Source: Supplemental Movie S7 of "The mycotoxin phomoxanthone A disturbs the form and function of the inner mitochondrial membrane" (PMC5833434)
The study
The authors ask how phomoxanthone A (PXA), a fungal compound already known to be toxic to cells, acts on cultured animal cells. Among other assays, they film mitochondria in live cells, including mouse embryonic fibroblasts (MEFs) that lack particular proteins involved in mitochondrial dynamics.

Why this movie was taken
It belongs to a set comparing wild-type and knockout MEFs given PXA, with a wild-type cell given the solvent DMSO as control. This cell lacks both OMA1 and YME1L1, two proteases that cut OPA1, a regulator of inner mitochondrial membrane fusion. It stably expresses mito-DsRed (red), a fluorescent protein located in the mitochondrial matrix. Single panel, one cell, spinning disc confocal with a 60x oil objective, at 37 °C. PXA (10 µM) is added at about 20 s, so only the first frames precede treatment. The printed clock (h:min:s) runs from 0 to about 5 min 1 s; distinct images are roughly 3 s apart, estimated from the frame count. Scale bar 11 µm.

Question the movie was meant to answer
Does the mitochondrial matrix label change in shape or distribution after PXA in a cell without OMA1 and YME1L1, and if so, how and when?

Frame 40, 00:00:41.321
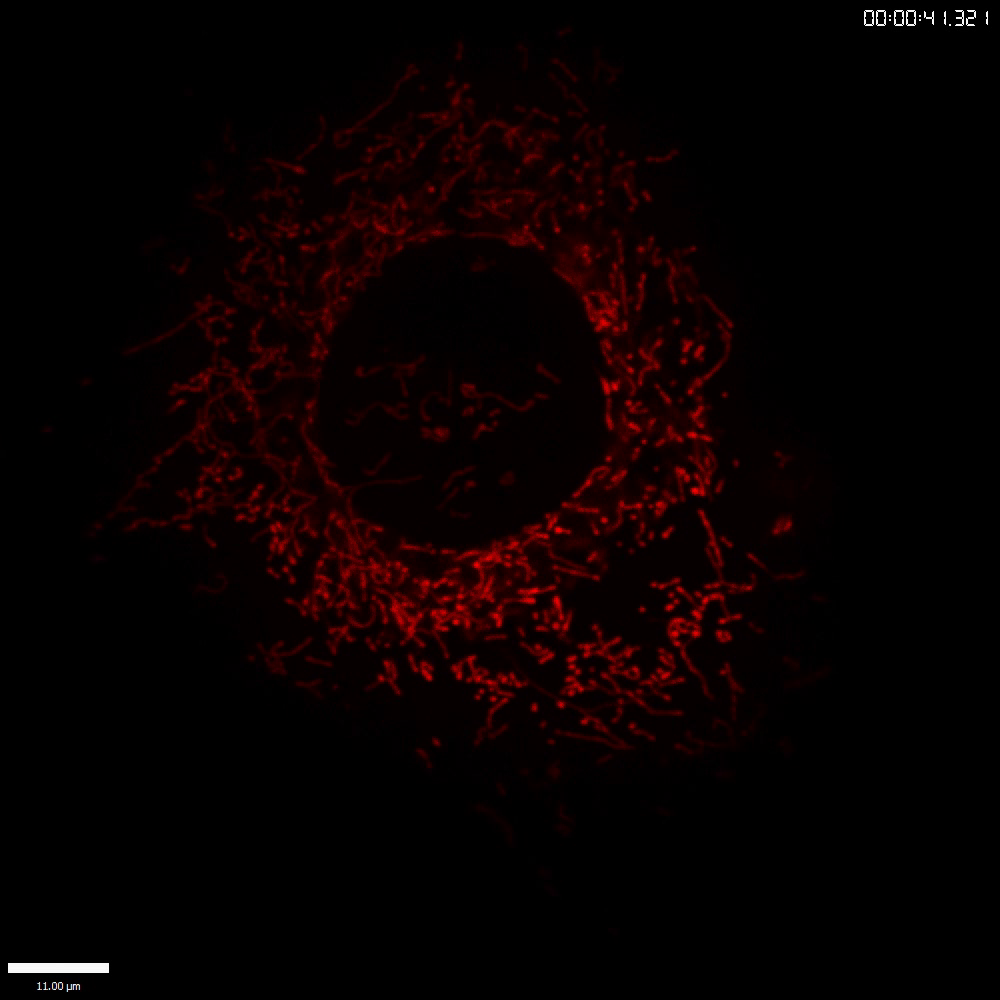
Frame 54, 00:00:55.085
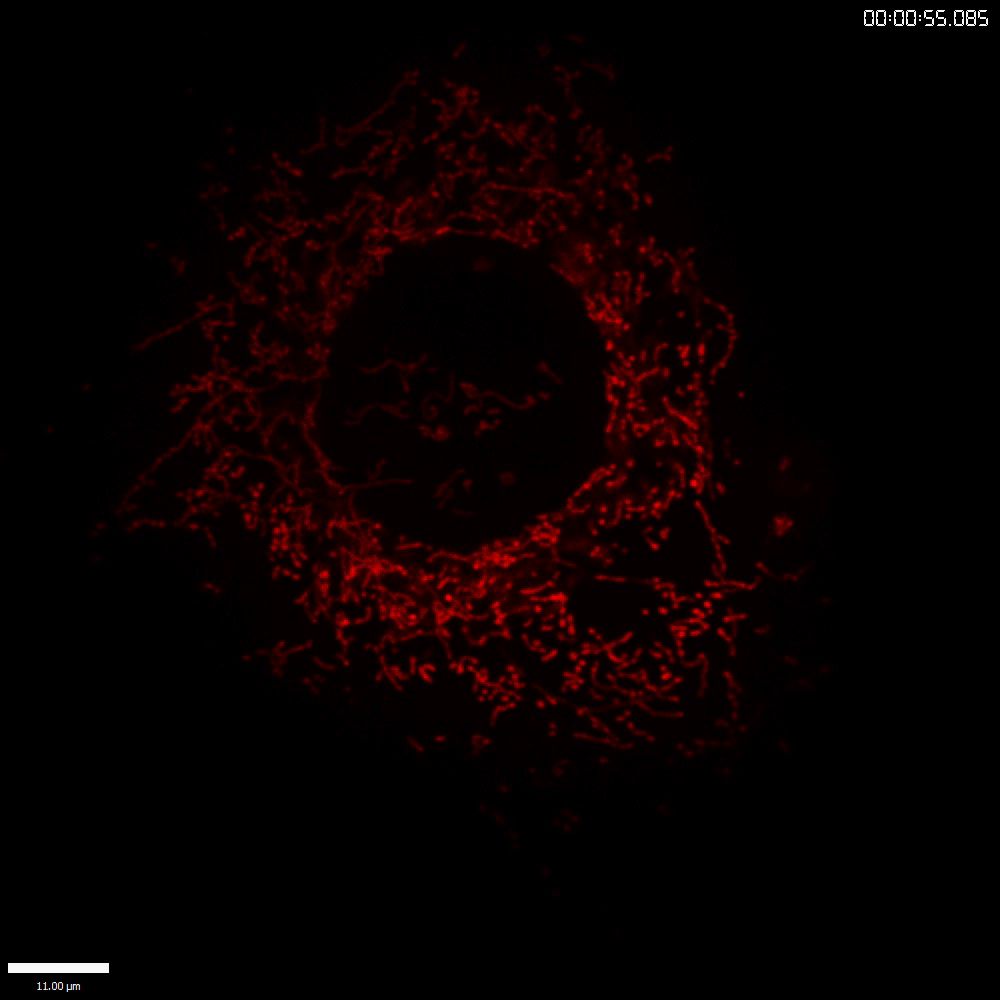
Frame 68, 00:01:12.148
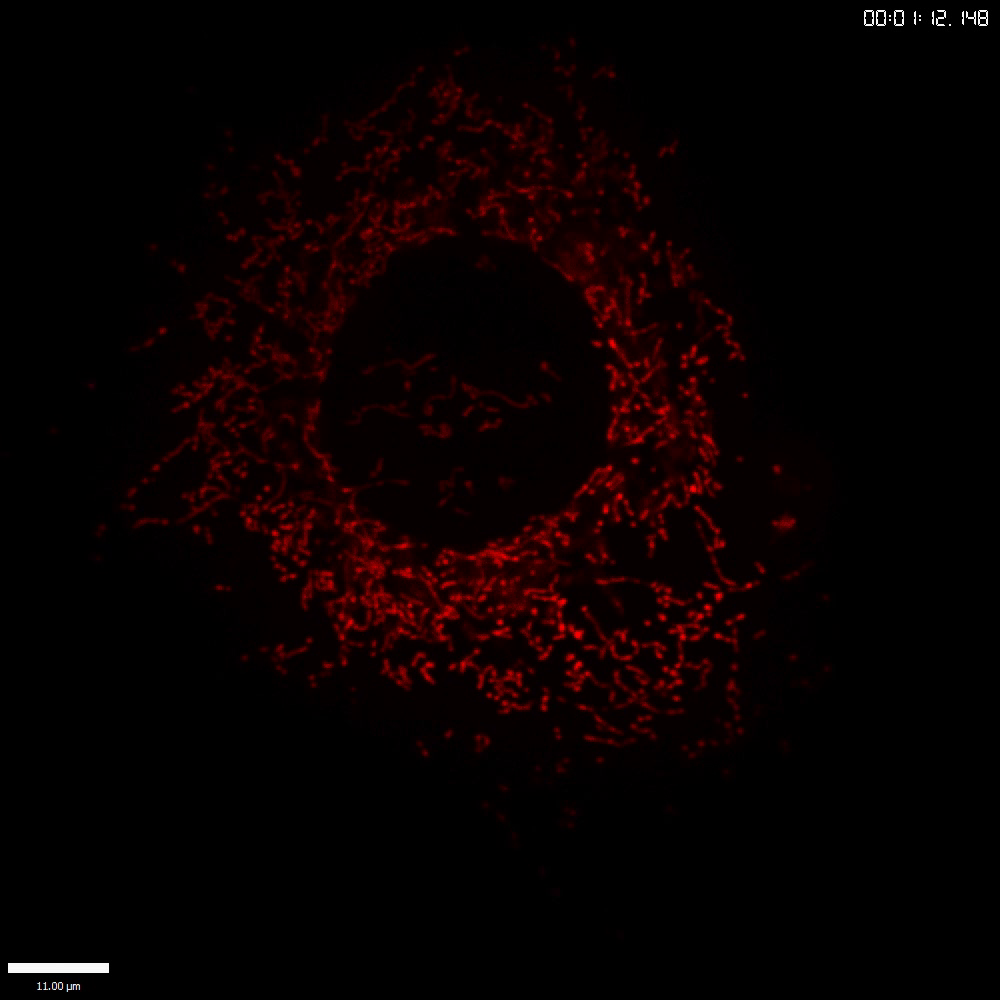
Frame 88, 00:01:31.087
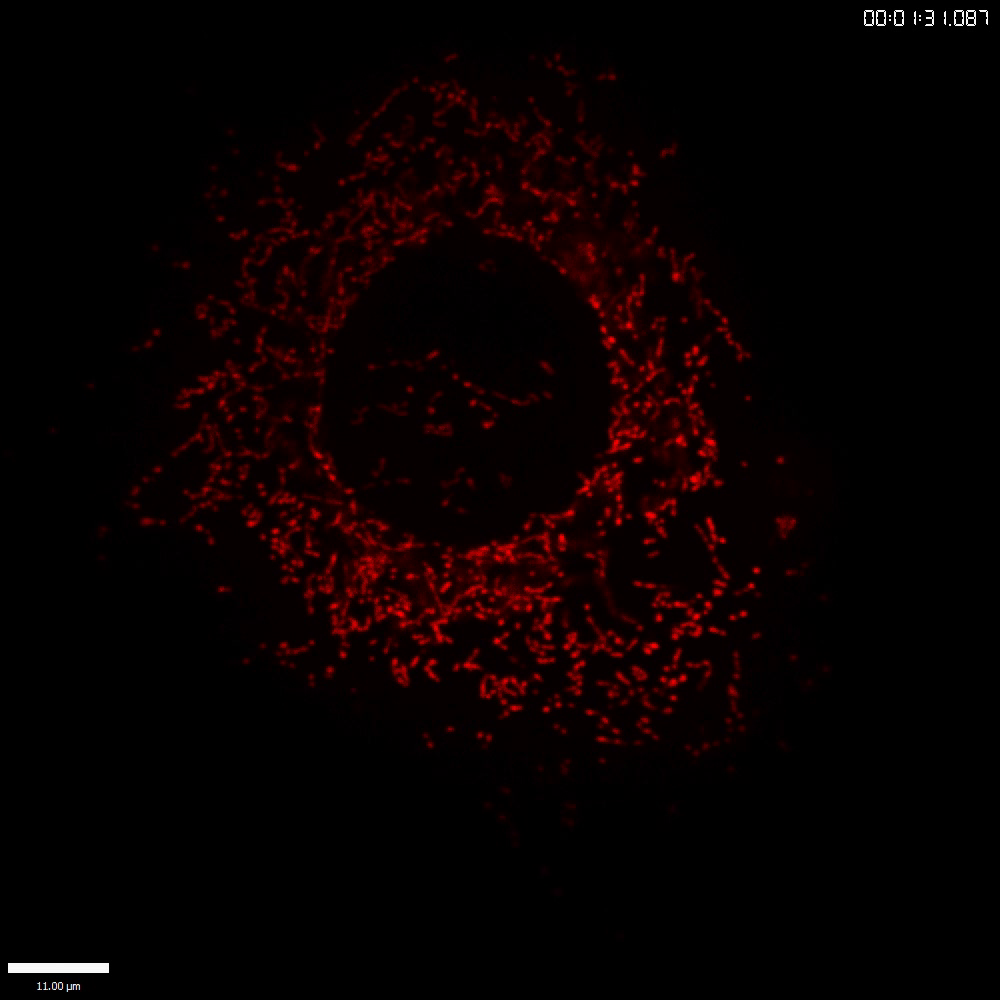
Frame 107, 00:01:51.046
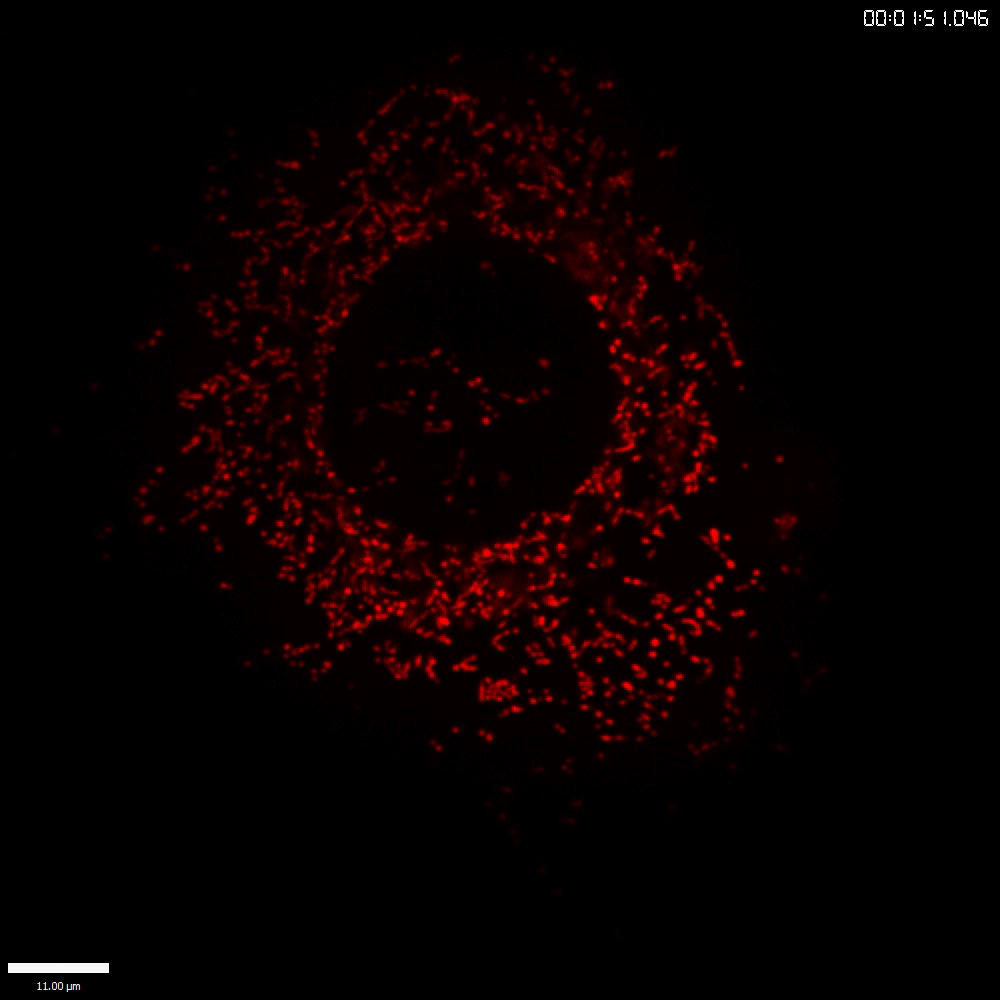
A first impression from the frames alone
Matrix tubules pearl at many sites almost at once, in place, without OMA1 or YME1L1. Seen: smooth tubules become strings of beads on their former paths within about 10-20 s, with faint matrix links remaining before the beads separate. Known: ordinary division usually cuts a tubule at one place, and stress-induced OPA1 cleavage needs OMA1. Inference: PXA probably acts along the whole inner membrane, through tension, ion balance or crista anchoring. The outer membrane may stay continuous at first, so matrix fragmentation could come before, or occur without, organelle division.

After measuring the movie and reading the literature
Toxin turns mitochondrial tubes into bead strings
In the one cell filmed without the two proteases that cut the fusion protein OPA1, thread-like mitochondria became rows of beads within one to two minutes of adding a fungal toxin, a fragmentation that the source paper already reports and assigns to the inner membrane.

The key tests of the proposed mechanism cannot be run on this material: there is no outer-membrane label, no bleaching of a bead, and no solvent movie of this genotype. What can be judged is the shape change, and it is real in the one double-knockout cell filmed. 

The share of matrix label in small round bodies stays at 0.16-0.18 for 50 s and reaches about 0.5 by 150 s; 17 of 17 scorable regions change. Total signal is kept and the one blurred image lies outside the window. 

The reader overstated two points. Regions reach half-way between 83 and 138 s, so beading is cell-wide but staggered. The flank tubule carries seven maxima by 55 s, whereas the nuclear one is smooth to about 75 s and breaks from one end. Nor is it strictly in place: the pocket tubule retracts. Link depth on the flank tubule did not change measurably from early frames, so persisting links there are seen by eye only. 

Beading recurs in 2 of 2 other PXA movies and is absent in 1 of 1 solvent movie. One straight wild-type tubule was clear enough to measure: maxima rose from 3 to 6-7, the weakest link fell from 0.48 of bead height to 0.02 within 54 s, and its beads then drew together, shortening the row from 9.1 to 7.3 µm; the solvent tubule at that site did neither. The DRP1-knockout field beads too, but minutes after PXA instead of tens of seconds. This weakens phototoxic pearling and DRP1 division as main causes without excluding a contribution from either in the double knockout. 

The interpretation is already the paper's headline. The text calls fragmentation independent of OMA1 and YME1L1 and cites this movie. Figure 6 shows no short OPA1 forms appearing in the dual knockout, Figure 7 shows this genotype at 5 min and HeLa at 45-90 s, Figure 8 shows matrix fragments inside connected outer membrane in DRP1-knockout cells, and Figure S6 extends this to DRP1-OPA1 knockouts. The Discussion already proposes lost tethering and inner-membrane retraction. Two cautions remain: the two-membrane evidence is from 30 min, and wild-type outer membranes are scored as fragmented as well. 

Inner-compartment beading is also known in neurons, where OMA1 lengthens it but is not required. What is left is the brief linked-bead stage and its timing, from one tubule measured well and one cell or field per genotype: a detail, not a mechanism.

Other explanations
1. DRP1-dependent division at many sites as main cause in the DKO (about 10%; more likely a contributor to final separation). For: DRP1 is present in S7; the one DRP1-KO field is far slower. Against: that field still beads; slower timing may reflect a different field, mixing or its 20 s interval. 
2. Phototoxic pearling of fibroblast mitochondria (about 8%). For: PMC11853634 reports it in fibroblasts, mostly when fission is reduced; no solvent movie of the DKO. Against: none in 5 min of S5; S8 flat through 9 min before PXA; S6 beads within tens of seconds of PXA. 
3. Focus, bleaching, display or saturation (under 2%). Against: conserved mean in S7, few saturated pixels, a single isolated blurred frame. S6 does lose about half its mean signal over 5 min, but its beading is complete before most of that loss.

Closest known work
Nearest: PMC5833434 (source, opened). Same cell, drug and conclusion. Left over: bead counts, link loss and timing. 
PMC5472732 (passages opened): repeated constriction of the mitochondrial inner compartment, independent of outer-membrane constriction and increased by DRP1 inhibition, linked to Ca2+ and K+. Same: matrix beading. Differs: spontaneous and repetitive in neurons; OMA1 knockdown shortens it without changing its probability, so beading without OMA1 is not in itself a contradiction. 
PMC13627768 (passages opened): review of mitochondrial pearling through tension and Ca2+; topology of the two membranes at necks called unresolved. 
PMC11853634 (passages opened): phototoxic pearl-necklace mitochondria in fibroblasts, reversible, double membrane intact. 
PMC7356042 (passages opened): CPS1 as a PXA target; repeats the source's account of inner-membrane fragmentation.

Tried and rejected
Hessian blobness score: barely moved even in S6, where beading is obvious, so it failed its positive control; replaced by object roundness, which separates S6 from S5. 
Link depth on the S7 flank tubule: no clear change against early frames; not used as support. 
Fixed-path kymograph of the S7 nuclear tubule: blurred by drift; used for timing only. 
S8 tile timings (median 20-80% 920 s; 9 of 15 tiles passed) and S8 strand are noisy; only the whole-field fit is used. The S6 strip loses a bead from its span at 78-108 s, giving falsely low variation there. 
S5-last to S6-first correlation (0.715) is no better than S5-first to S5-last (0.711), so "same cell" rests on appearance. 
Bead spacing against tubule radius not measured: tubules are near the resolution limit.

